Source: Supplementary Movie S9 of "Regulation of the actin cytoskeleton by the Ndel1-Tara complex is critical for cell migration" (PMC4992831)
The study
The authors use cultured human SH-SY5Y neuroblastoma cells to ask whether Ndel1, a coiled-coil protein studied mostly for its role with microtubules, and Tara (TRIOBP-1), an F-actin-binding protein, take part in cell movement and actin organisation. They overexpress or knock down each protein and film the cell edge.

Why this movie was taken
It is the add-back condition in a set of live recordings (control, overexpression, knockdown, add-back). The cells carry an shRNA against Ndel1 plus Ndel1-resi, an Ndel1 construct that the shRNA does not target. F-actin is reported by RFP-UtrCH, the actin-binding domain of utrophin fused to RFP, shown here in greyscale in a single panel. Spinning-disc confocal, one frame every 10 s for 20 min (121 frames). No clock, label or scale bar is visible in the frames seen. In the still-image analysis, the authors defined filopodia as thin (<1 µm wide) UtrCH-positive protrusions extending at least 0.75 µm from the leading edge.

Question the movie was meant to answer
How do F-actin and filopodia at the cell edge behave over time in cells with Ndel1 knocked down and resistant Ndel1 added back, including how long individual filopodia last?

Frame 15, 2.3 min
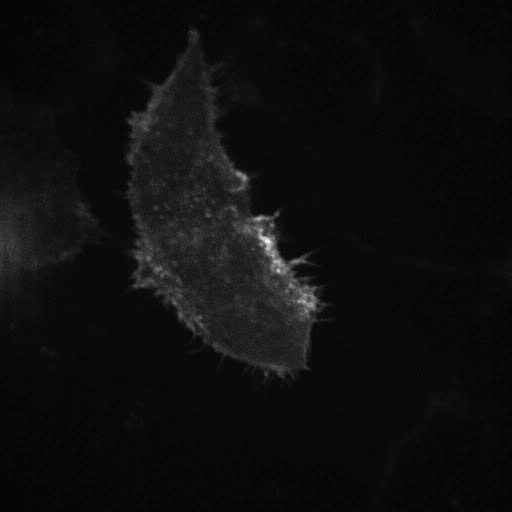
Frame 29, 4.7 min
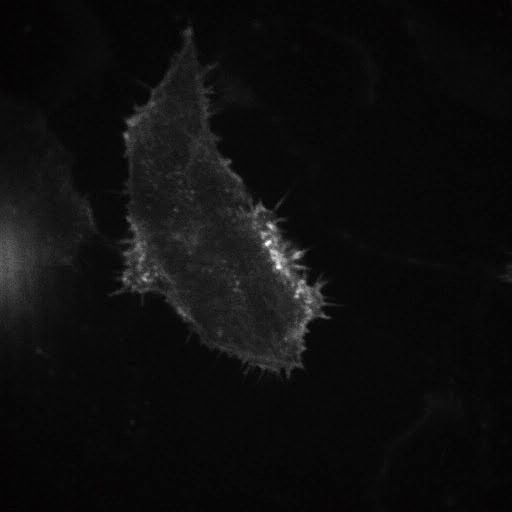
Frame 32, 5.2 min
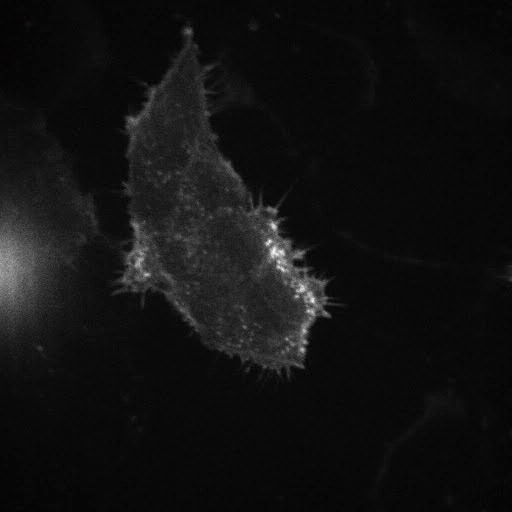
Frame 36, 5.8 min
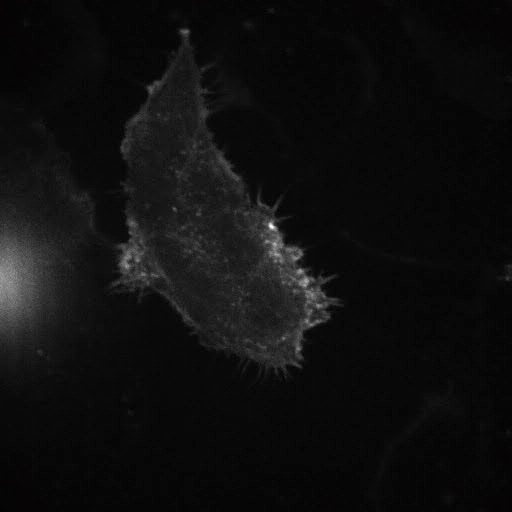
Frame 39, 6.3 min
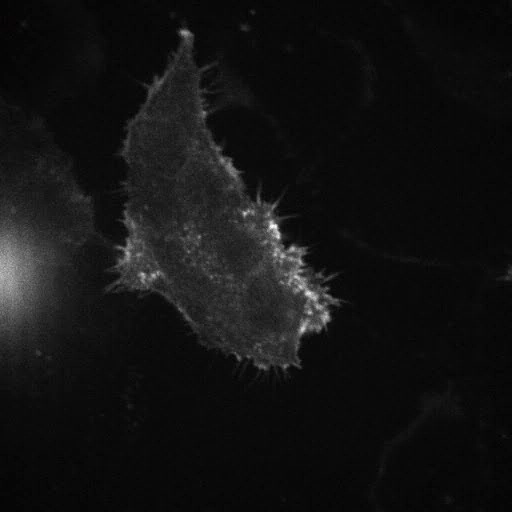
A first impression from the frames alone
The opposing actin lobe develops where a neighbour's strand meets the cell. Seen: the neighbour's pointed tip faces the moderately actin-rich patch from the start. A thin strand from that tip is visible toward the patch by about 2.8-3.3 min, when F-actin gathers there into a dense lobe. The strand still ends at the lobe as the lobe rearranges at 5.7, 6.8, 8.0, 10.8 and 12.0 min. The notes treat the lobe as a self-contained second protrusive zone. Established: cell-cell contact and pulling can trigger local Rac, Arp2/3 or formin activity. Inference: the second zone may be induced or maintained by contact or tension. Because the patch existed earlier, contact could equally be a consequence of protrusion there.

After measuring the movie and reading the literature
Actin-rich bulge beside an already existing cell bridge
In one neuroblastoma cell, a short-lived actin-rich bulge grew beside a thin bridge to a neighbour, but the bridge was already there before the bulge grew and was still there after its actin faded, so the film does not show that the contact caused or maintained it.

No test of cause is possible on this film: nothing was cut, and no Rac, tension or adhesion reporter was imaged. What follows concerns one lobe and one strand in one cell.

The first reader saw a dense F-actin lobe form on the left flank of an Ndel1 add-back cell where a neighbour's thread meets it, and proposed that contact or tension induces or maintains it.

The lobe is real. Its signal relative to the cell body is about 1.1 in frames 1-8, steps up at frame 9, peaks near 3.2 at 4-6 min and is back to about 1.1 by frames 58-61. The edge moves toward the neighbour meanwhile. Relative to the right-hand actin zone of the same cell it goes 0.44, 1.06, 0.62, so display scaling is not the whole story.

The thread is real, but the timing given is not right. Averaging four frames shows a faint bridge across the gap in frames 1-4, about 80 s before the lobe rises. Its growing clarity is at least partly focus, which rises through the cell. A thread held above the glass is inferred; such threads are documented in SH-SY5Y cells.

Three findings count against contact as the cause. The thread is present to the end, when lobe signal is 0.7 of body; focus confounds the late decline, yet filopodia at the lobe are still sharp at frames 58-70. It lands about 40 px from the corner that protrudes most. And filopodial contact with another neighbour at the upper right builds no dense lobe.

Several results lean the other way. Flank actin shifts 15 px toward the landing site. Faint strands on the cell's right also point to, and later meet, its main actin zone, although that zone was brightest before the visible strand end reached it. In S1 a lobe lies beside a neighbour's corner.

Across other movies, 0 of 5 show a clear strand-and-lobe repeat. Actin-rich zones at edges with no visible neighbour occur in S3, S7 and S1, though unlabelled contacts could be missed. Rim actin and signal outside are not consistently related, but that test is coarse.

The paper, including Figure S5, analyses filopodia length, lifetime and number only. Contact is known both to remodel actin at new junctions and to suppress protrusion in neural crest.

I conclude that an ordinary transient protrusion most likely grew on an already bridged flank (about 70%); the contact reading stays open at about 15%.

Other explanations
1. Contact or tension induces or maintains the lobe (about 15%). For: co-location, centroid drift, bridge precedes the rise, right-side strands, one S1 case. Against: bridge present about 80 s before the rise; lobe actin falls while the bridge stays (focus partly confounds this); upper-right contact without a lobe; rim actin versus signal just outside gives r = 0.03 (S9), 0.04 (S7), -0.37 (S1), 0.01 (S8), 0.21 (S3), -0.26 (S2), a test too coarse for thin strands.
2. Protrusion brings about or strengthens the contact (about 10%). For: the edge moves 20-30 px toward the neighbour while the strand becomes clearer. Against: a bridge already spans the gap in frames 1-4.
3. Focus and display scaling alone (about 5%). For: focus rises and the late decline is cell-wide. Against: the lobe changes relative to the right zone, its outline advances, and filopodia at the lobe are still sharp at frames 58-70.

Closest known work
Nearest opened: PMC5322400: SH-SY5Y cells often make thin F-actin threads between cells, not attached to the substrate. Same: cell line and kind of thread. Differs: passages read describe no actin lobe at a landing site, and cargo transfer, needed there to call it a nanotube, is untested here. PMC5868805 (opened): Rac1- and FMNL2-dependent actin remodelling at new epithelial contacts; differs: broad epithelial contacts. PMC7862658 (opened): contact-dependent protrusion asymmetry; it states that N-cadherin contact in neural crest inhibits Rac1 at the contact, opposite to the reader's proposal. PMC6450976 and PMC2913244: abstracts only. A check found no paper on thread landing inducing a lamella, within open titles and abstracts. Left as new: only the one-cell coincidence, without shown cause.

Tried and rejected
Strand contrast through frames 23-36: the cell's filopodia and edge enter the measuring columns (x116 reaches 0.94), so r = 0.78 between strand and lobe in frames 9-30 is not used, though it points toward the contact reading. First ridge search: contaminated after about frame 25, mask failure at frame 47. Drift estimates: patches contain moving structures, not used as stage drift. Rim-versus-outside correlation: registers broad neighbours in S9 and S1, too coarse for threads. Late fall of lobe actin as a pure biological event: confounded by focus.

